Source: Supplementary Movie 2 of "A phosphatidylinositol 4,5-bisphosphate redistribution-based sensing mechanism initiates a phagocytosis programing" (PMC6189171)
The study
The authors study how phagocytes take up solid particles, such as polystyrene beads, without a dedicated receptor. They test what the membrane lipid PIP2 and the membrane-linker protein Moesin do in this uptake, using cultured cell lines.

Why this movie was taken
It accompanies a drug test in which Geneticin (G418), a compound that sequesters PIP2, is used to block PIP2 function. Living cells express PH-PLCδ-GFP (green), a fluorescent probe that binds PIP2 and so reports where it is available. The cell line is not stated for this movie; RAW264.7 mouse macrophages are likely, as they are used in the related imaging. The red label gives the Geneticin concentration: the first frame reads 0 mM and the last 10 mM; the caption also names 0.1 mM, so the conditions probably play one after another, with different cells in view. The yellow clock is in minutes and probably restarts for each condition. Geneticin was added at time 0. The caption says 40 min, but the last usable frame reads 19:15. Playback is 8 frames per second. No scale bar is visible.

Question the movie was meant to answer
Does the location of the PIP2 probe within cells change over time after Geneticin is added, and does this depend on concentration?

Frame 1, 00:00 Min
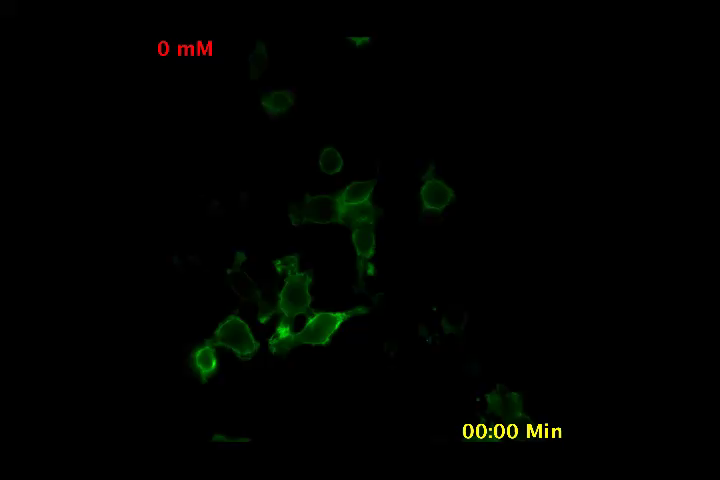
These cells keep most of their PIP2 in the inner leaflet of the plasma membrane, where from other work it anchors linkers such as Moesin that tie the membrane to cortical actin, and also serves as substrate for phospholipase C and PI3-kinase. PH-PLCδ-GFP binds the PIP2 headgroup reversibly, so the probe is shared between membrane and cytosol according to how many headgroups are free. It also binds soluble IP3, so a shift into the cytosol could mean PIP2 masking, PIP2 hydrolysis or IP3 production. Geneticin is a positively charged aminoglycoside that should cover the acidic headgroups and compete the probe off; the lipid itself need not be destroyed.

In this 0 mM control, PIP2 is available at the surface: the probe outlines most well-focused cells as a thin rim, above a weaker but clear cytosolic pool. The signal is stronger in some protrusions and at cell contacts, probably because folded or overlapping membrane adds up there, though local PIP2 enrichment is possible. The cells are attached, several with extended processes and a few rounder. Brightness varies widely between cells, most likely from unequal probe expression, so the rim-to-cytosol contrast within each cell is the measure to follow.

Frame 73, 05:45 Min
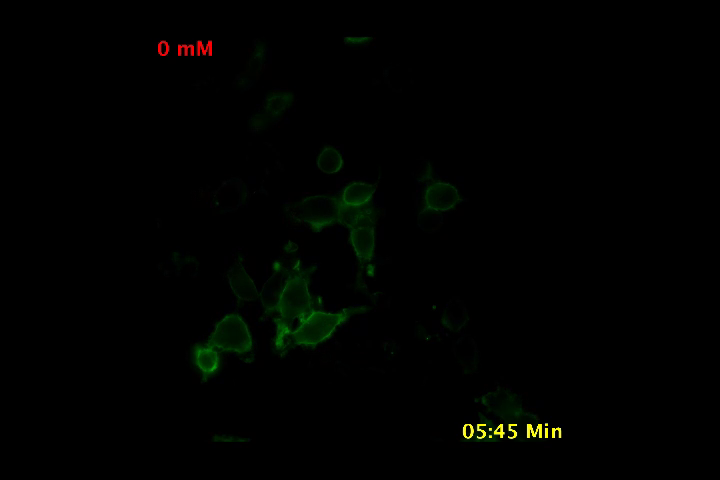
Without the drug, these cells hold PIP2 availability at the plasma membrane while continuously reshaping that membrane. After almost six minutes the probe still rims the cell bodies over a weaker cytosolic pool, with no sustained shift inward. Rim and cytosol dim together, which fits photobleaching better than PIP2 loss.

The surface activity is local. The large central cell's ruffled protrusion, prominent until about 01:45, thins and breaks into small bright remnants, while short curved folds come and go along its flank and far end. A neighbour in the upper cluster loses signal from its outer protrusion and builds a ruffled edge on another side by 04:45, and the isolated cell becomes rounder. Actin assembly and disassembly probably drive this, with PIP2 recruiting actin regulators and membrane linkers, although actin is not labelled. The curved folds could be ruffles or early macropinocytic cups; no closure into a vesicle can be followed. Later conditions must therefore show rim loss beyond this normal turnover and dimming.

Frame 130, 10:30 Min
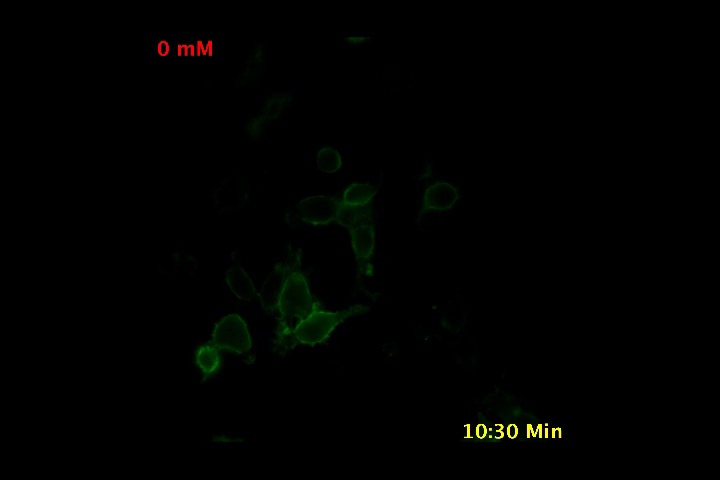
These untreated cells still keep PIP2 available at the plasma membrane after more than ten minutes: the probe continues to outline the cell bodies, and overall dimming brings no inward shift. In the left cell of the upper cluster and the slender cell to the left of the central group, the rim even stands out more clearly against the cytosol. Both cells also become more compact ovals, so steeper side walls or a small focus change could explain this without any rise in PIP2.

The ruffled edge built earlier by that upper-cluster cell is transient. It shrinks by about 07:15, leaving a smoother flank by 08:00, probably as its supporting actin disassembles and the membrane folds back into the cell surface. Between the central cell and its spindle-shaped neighbour, small folds keep changing shape, and a rounded one remains at 10:30, while the bright remnants beyond the central cell's far end become fainter and more dispersed. Local folding thus changes within minutes while the PIP2-bound probe persists at the surface.

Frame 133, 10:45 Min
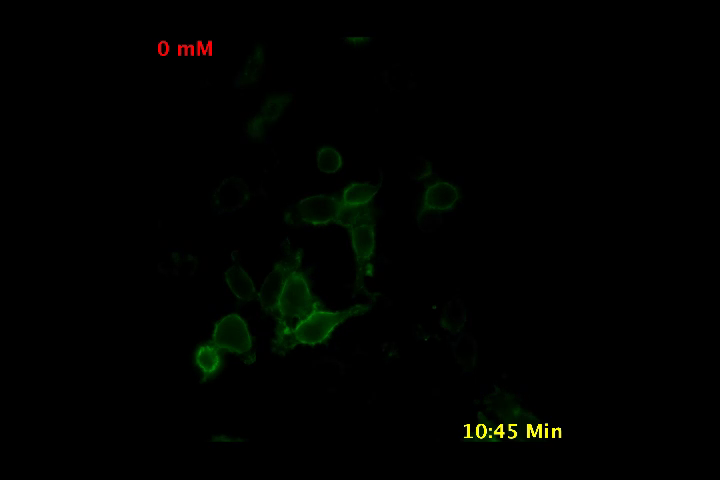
These untreated cells do not visibly redistribute the PIP2 probe over these 15 seconds. It still rims the cell bodies above a weaker cytosolic pool, and the rounded fold between the central cell and its spindle-shaped neighbour stays in place.

Every cell brightens at once, by nearly half over the field. Faint cells and thin processes roughly double, while the brightest rims gain only about a quarter, so cytosol gains more than rim and the rim-to-cytosol ratio drops in several cells (from about 2.6 to 2.0 in the cell beside the small bright round one). A step that depends on brightness alone, in cells with no drug and no change of shape, comes from the recording or the video encoding rather than from PIP2 synthesis or probe release. It sets a caution for the treated cells: a field-wide brightening can mimic a small inward shift, so real displacement should show rims falling.

This also tempers two earlier readings: part of the dimming, including the fading of the remnants beyond the central cell's far end, was probably an imaging effect rather than photobleaching or membrane loss.

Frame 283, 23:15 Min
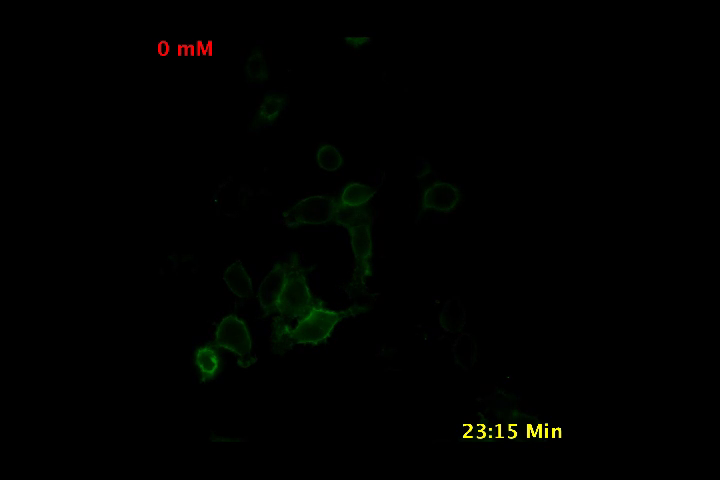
The untreated cells keep PIP2 available at the plasma membrane for more than 23 minutes while their surface activity rises and subsides. The probe still rims the cell bodies as rim and cytosol fade gradually together, which again favours photobleaching as the main cause of this slow dimming; a drop in PIP2 availability should instead shift probe inward.

Between the central cell and its spindle-shaped neighbour, a ruffle stands out brightly at 12:45, flattens against the central cell's flank by 15:00 and leaves only small irregularities later. A burst of actin assembly followed by disassembly probably drives it, and its brightness may simply be stacked membrane. The spindle-shaped cell keeps a sharp rim with short spikes, probably filopodia or retraction fibres, while its tapered process fades.

The two faint cells at the top change from diffuse patches to rings around darker interiors. Rounding or a focus change could reveal their side walls, so this need not mean new PIP2.

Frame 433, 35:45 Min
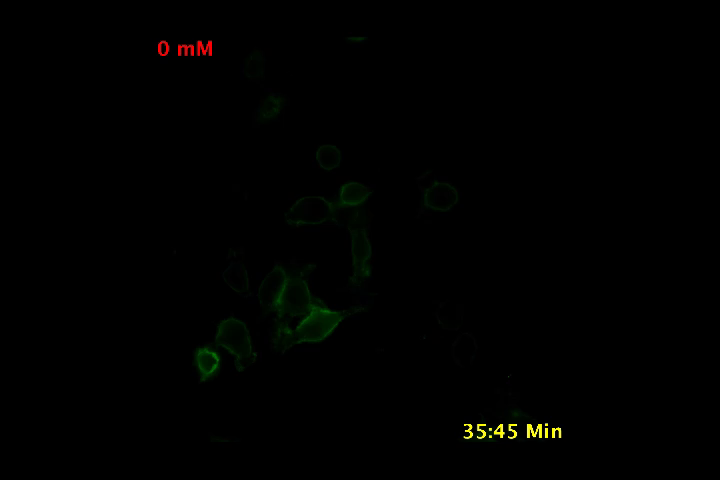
Untreated cells keep PIP2 availability at the plasma membrane for almost 36 minutes, so time and imaging alone do not drive the probe off the surface. Rims persist as overall signal falls, and the left cell of the upper cluster still has a clear outline around a dark interior. The spindle-shaped cell follows the same pattern: its lower edge loses most of its spikes only near the end, but its rim stays about twice as bright as its cytosol. Spike retraction there probably reflects local actin turnover rather than PIP2 loss.

Membrane remodelling continues locally. Where the central and spindle-shaped cells meet, a small rounded fold at 33:45 becomes a flatter flap by 35:45, probably through actin turnover; no vesicle is seen to form. The cell beside the small bright round one draws its curled foot closer to its body.

Late on, thin processes and the bridge in the upper cluster fade more than the rims, and the ring in one faint top cell blurs into a patch again, suggesting a focus shift on top of photobleaching.

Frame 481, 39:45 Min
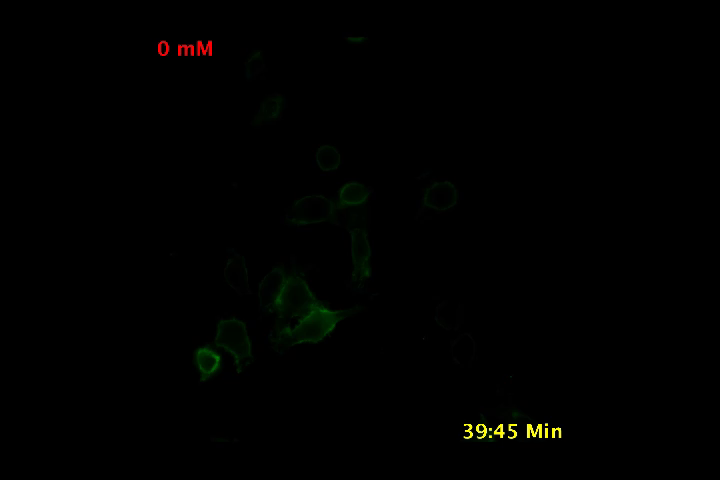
The untreated cells still hold accessible PIP2 at the plasma membrane close to 40 minutes, the full time named in the caption. Rims persist over weaker cytosol in nearly all of them as both keep fading. The spindle-shaped cell is the one mild exception: along its lower edge the rim weakens from nearly twice to little more than the cytosolic signal, while its opposite rim stays bright. Such a one-sided loss fits a changed slope of that edge better than PIP2 loss, and it shows how much one control cell can drift. A lasting shift in several Geneticin-treated cells could not be put down to time or imaging alone.

Remodelling continues at the edges. The central cell's upper protrusion fades by about 38:30, while the flap at its contact with the spindle-shaped neighbour shrinks and merges into a sloping flank, leaving a broader-based, more triangular cell. Retraction at one edge and spreading at another would fit local actin turnover, although a focus shift may add to the fading. The cell beside the small bright round one becomes more angular as its curled foot narrows to a short tail, probably through cortical tension between adhesions.

Fine spikes reappear on the spindle-shaped cell's lower edge, so their earlier loss was temporary.

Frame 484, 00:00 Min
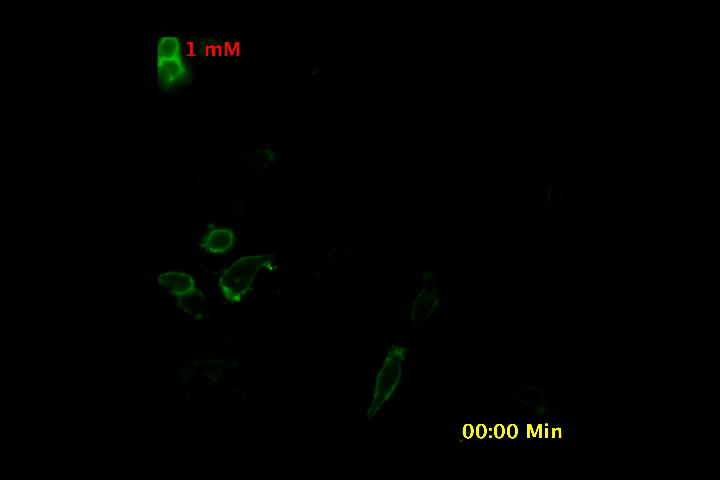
At the start of Geneticin exposure, a new set of cells still has accessible PIP2 at the plasma membrane. The visible label reads 1 mM, although the caption names 0.1 mM, so the exact dose is uncertain. The clock has restarted, so the jump from the control is a change of cells and dose, not a response. Their brighter rims cannot mean more PIP2 either, since the control cells had faded for 40 minutes and expression differs between cells.

PH-PLCδ-GFP outlines the compact cell, the curved elongated cell and the lower spindle-shaped cell over weaker cytosol, so little or no probe has been displaced yet. It is strongest in the folded base and tip of the curved cell, in the spindle's ruffled end and where the two brightest cells touch, probably from stacked or paired membranes. A small spot inside the curved cell could be a vesicle or a surface fold.

If Geneticin at this dose reaches and masks enough PIP2, these rims should weaken as cytosolic probe rises; bleaching alone should dim both.

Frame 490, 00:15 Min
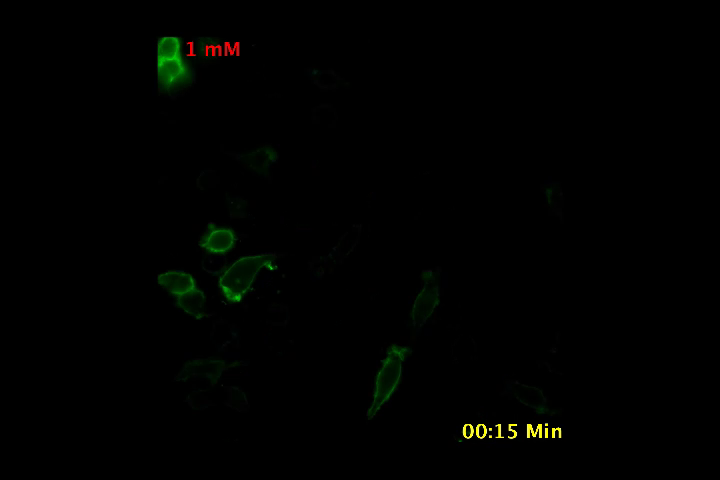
These cells keep their PIP2 accessible through the first 15 seconds of 1 mM Geneticin. PH-PLCδ-GFP still rims the compact, curved and spindle-shaped cells over a weaker cytosol, and the curved cell's folded base and tip are unchanged. From other work, this probe exchanges on and off PIP2 within seconds, so extensive masking should already release some of it. The stable rims therefore suggest that little drug has reached the inner leaflet. That is plausible because Geneticin is highly charged, crosses membranes poorly and probably enters cells largely by endocytosis.

Weakly expressing cells across the field, including the rounded one between the compact and curved cells, become easier to see all at once. As in the control at 10:45, this is better explained by video compression or a slight focus shift than by new PIP2 or probe release. The spot inside the curved cell stays in place, leaving vesicle or surface fold undecided.

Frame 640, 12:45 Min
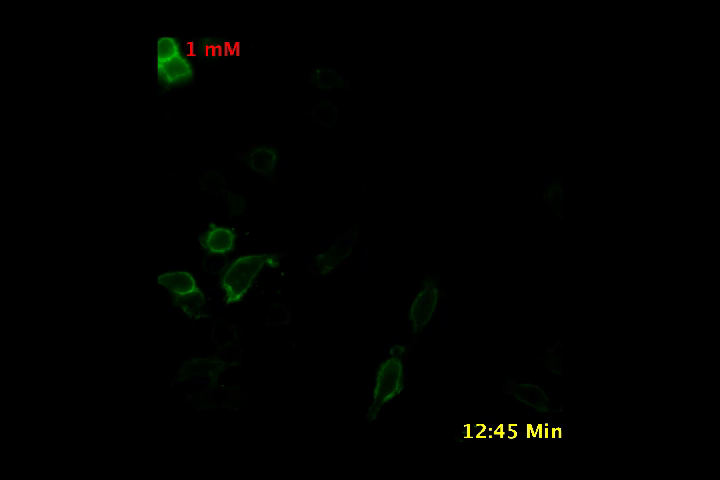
After almost 13 minutes in Geneticin labelled 1 mM, these cells still keep enough PIP2 accessible to hold PH-PLCδ-GFP at the plasma membrane. The compact, curved and spindle-shaped cells retain rims at least twice as bright as their cytosol, and the general dimming brings no clear inward shift, much as in the control. Limited drug entry, or too little drug to mask most headgroups, could explain this.

Membrane folding changes more. The curved cell's bright folded base shrinks gradually to a narrower point, probably as actin-supported ruffles collapse and their stacked membrane spreads out. The spindle-shaped cell's splayed ruffle condenses into a knob by 04:30 and recedes by 10:45. Folding moves down its flank instead, where a thick fold lines the lower side by about 09:15, and a small ring-shaped protrusion forms at its former ruffled end by 12:45. That ring could be a ruffle, a cup or a bleb. PIP2 masking could favour a bleb by loosening Moesin's link to the cortex, but one protrusion with a probe-lined edge does not show this, and renewed folding elsewhere on the same cell shows that its actin machinery still works.

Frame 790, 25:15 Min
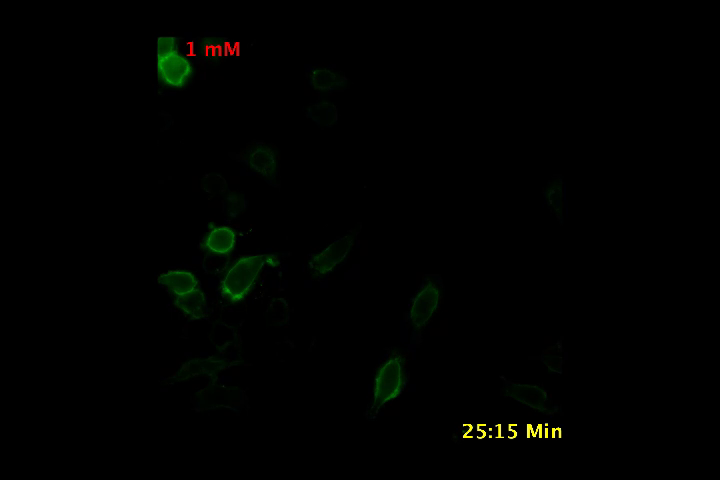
These cells still hold PH-PLCδ-GFP at the plasma membrane at 25:15. The interiors of the compact cell, the curved cell and the spindle-shaped cell look fuller from about 22:00 to 25:15, but their rims brighten at the same time, as does the whole field, with faint cells gaining most. The control brightened in the same way at 10:45. PIP2 masking, or IP3 production, should dim the rims as the cytosol fills, so this is better read as an imaging step than as slow Geneticin entry, although a small displacement in the curved cell cannot be excluded.

Some edges smooth while others keep folding. The compact cell's side flap folds down against the body and is gone by about 20:00, the curved cell's pointed base broadens and rounds, and the lower cell of the touching pair draws in its ragged end. The spindle's ring-shaped protrusion collapses by about 17:00, but a new crescent of membrane appears at the same end at about 17:30 and lasts until about 20:15. The thick fold on its lower flank persists and thins only slowly. At this dose actin can therefore still raise new folds, as in untreated cells.

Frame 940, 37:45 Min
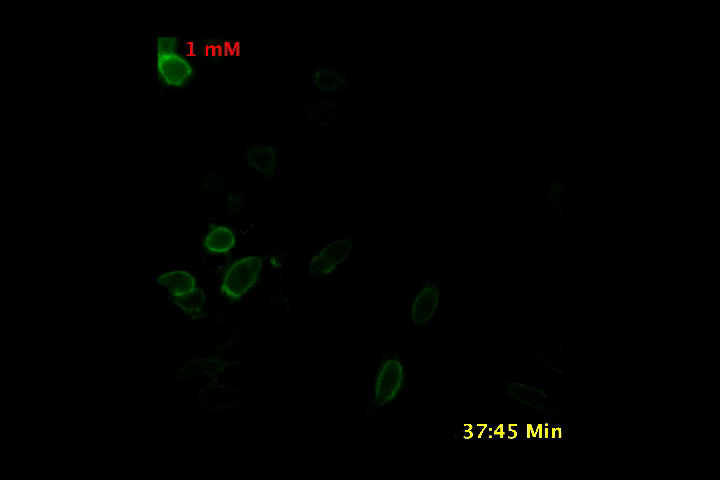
PH-PLCδ-GFP stays at the plasma membrane in these cells. By 37:45 the compact cell, the curved cell and the upper cell of the touching pair keep distinct rims, with rim-to-cytosol contrast close to that at the start of exposure; in the curved cell the rim stands out again at about 2.4 times the cytosol. At this labelled dose of 1 mM, most of these cells evidently keep enough accessible PIP2 to hold the probe at the membrane, much like the control.

Shape changes more. The curved cell draws in its tapered end: the neck thins sharply between about 27:30 and 29:00 and keeps fading, so by about 35:00 the bright tip looks almost cut off from the rounding body. The tip stays nearly in place, probably still adhering as cortical contraction pulls the body back. A very faint signal still spans the gap, so a thin tether may remain, though blur from the two ends could add to it. The nearby elongated cell also shortens its taper. Drug-weakened membrane-cortex attachment could contribute, but untreated cells also retracted processes.

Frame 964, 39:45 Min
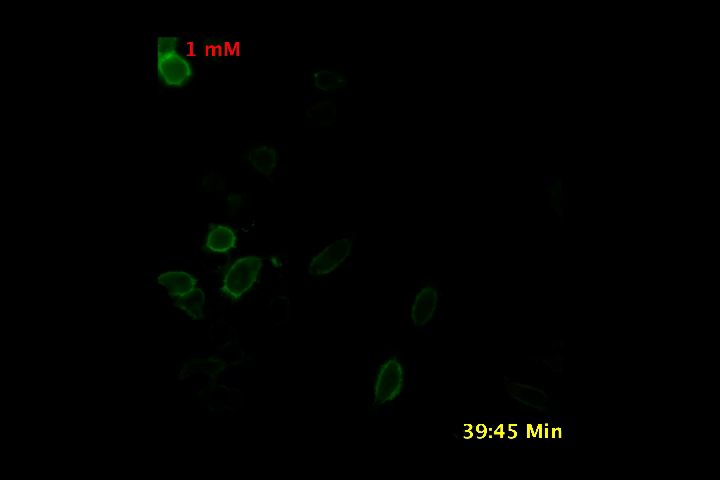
These cells still keep enough PIP2 accessible to hold PH-PLCδ-GFP at the plasma membrane after nearly 40 minutes in 1 mM Geneticin. The compact, curved and lower spindle-shaped cells retain rims over weaker cytosol, with no progressive inward shift. The bright cell at the field's edge has a less distinct rim, but its neighbours do not follow, so rounding or focus could explain it. At this dose the probe's distribution therefore looks much like the untreated baseline, although masking of a minor share of headgroups could go undetected.

Edges keep remodelling. The elongated cell beside the curved one loses the notched, lumpy outline of its lower end by about 38:45, leaving a smoother taper, and the curved cell's thickened base thins, probably as folds flatten through actin turnover. The compact cell's outline instead becomes more angular, with small points. The curved cell's tip stays in place, consistent with continued adhesion.

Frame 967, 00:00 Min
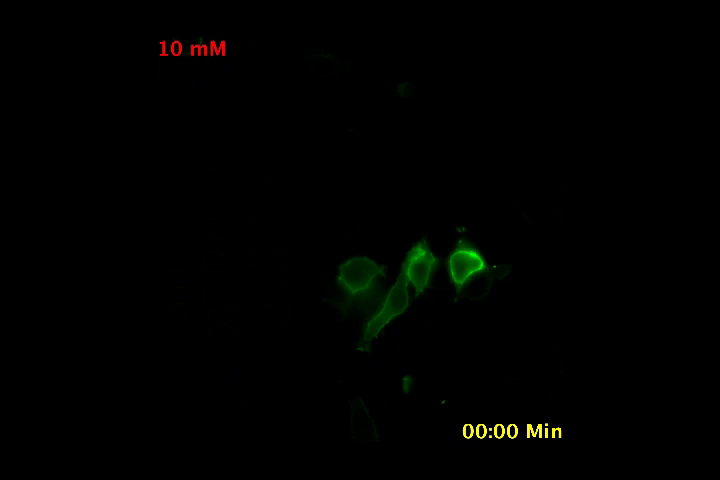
At the start of exposure to 10 mM Geneticin, another set of cells still has accessible PIP2 at the plasma membrane. The dose label has changed and the clock has restarted, so differences from the previous cells are not a drug response.

PH-PLCδ-GFP rims the rounded cell, the long spindle-shaped cell, the compact cell touching its upper end and the bright triangular cell, each over weaker cytosol. A very faint cell under the triangular one shows a clean ring around an almost empty interior. The triangular cell has the strongest rim, probably through higher expression and steeper side walls. The long cell already shows a thin rim over a fairly full cytosol around a darker, probably nuclear oval, so its later state must be judged against that start. Bright patches at the compact cell's top are probably folded membrane, and the long cell's flared foot suggests adhesion.

Ten times more drug than the last label, or a hundred times if the caption's 0.1 mM was used there, should raise entry and PIP2 masking, predicting rim loss with probe gained inside. If Moesin's membrane anchorage also weakens, edges could bleb or retract, although general toxicity at this dose could do the same.

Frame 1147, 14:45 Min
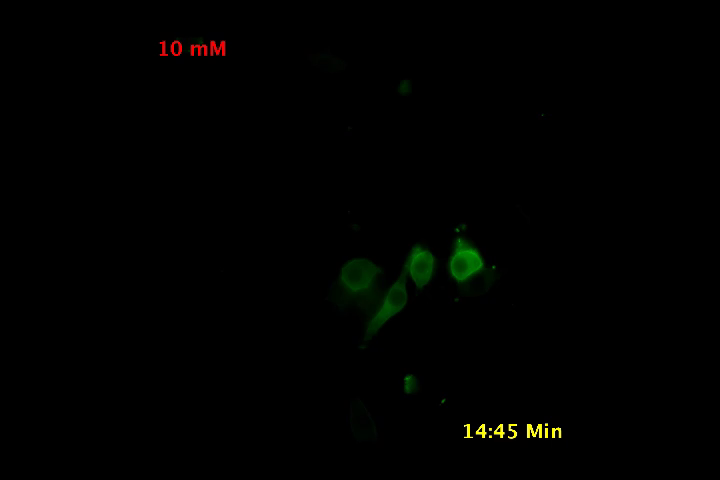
At 10 mM, the cells lose much of the PIP2-bound PH-PLCδ-GFP from the plasma membrane, the inward shift the earlier cells never sustained. Rims already weaken by 02:15, and most of the loss comes by about 07:15. In the triangular cell, rim signal drops by nearly a third while its cytosol holds steady; the faint cell beneath it turns from a ring into an evenly filled shape, and the compact cell's interior brightens. Bleaching alone cannot explain this. The long cell fills almost evenly, the triangular cell keeps a partial rim and the rounded cell a faint one. Darker ovals, probably nuclei, now stand out in the rounded and triangular cells too.

Geneticin masking PIP2 headgroups fits best. In other cells the related drug neomycin shields PIP2 and even slows its hydrolysis by PLC (PMC4676720). PLC activation by another route, with IP3 binding the probe, would still look similar. The early onset suggests faster entry than slow endocytosis alone would give.

Edges also smooth: the compact cell loses its folds, and the long cell its fine spikes and most of its flared foot. Weakened PIP2-dependent actin and Moesin anchorage could cause this, though toxicity remains possible. No obvious blebbing appears.

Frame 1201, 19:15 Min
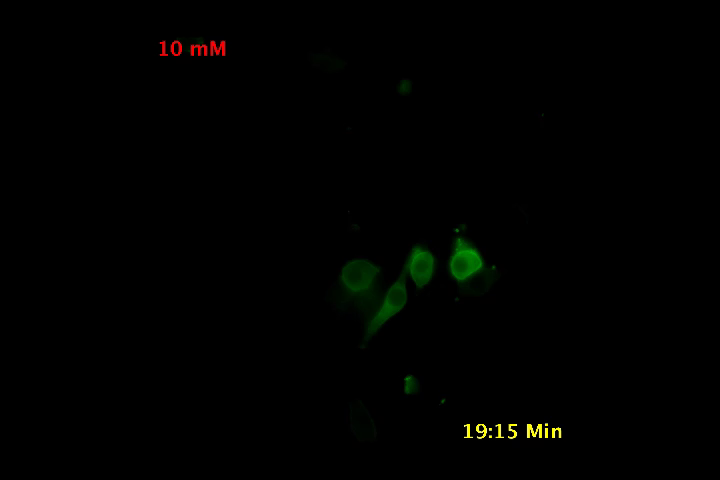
At 10 mM, PH-PLCδ-GFP stays displaced from the plasma membrane and begins to fill the nuclear regions as well. The dark ovals, probably nuclei, grow less dark: in the long cell the oval rises from about two thirds to about four fifths of the cytosolic signal, while the cytosol stays level. Small brightenings also occur in the ovals of the rounded and triangular cells. Probably freed probe leaks slowly into the nucleus, since membrane binding no longer holds it at the surface; a leakier nuclear envelope in stressed cells, or cytosol spreading above and below the nucleus, could add to it.

The membrane itself changes little. The rounded cell keeps a faint rim and the triangular cell a partial one. A brief burst of PLC activity would usually let the probe return as IP3 is cleared and PIP2 resynthesised, so lasting displacement favours continued masking by Geneticin; sustained hydrolysis remains possible.

The cells also barely change shape. No new ruffles form, unlike in untreated cells over similar spans, which fits a loss of PIP2-dependent actin regulation, though toxicity could also quiet the edges. The cells still retain soluble probe, so they have not grossly lysed.

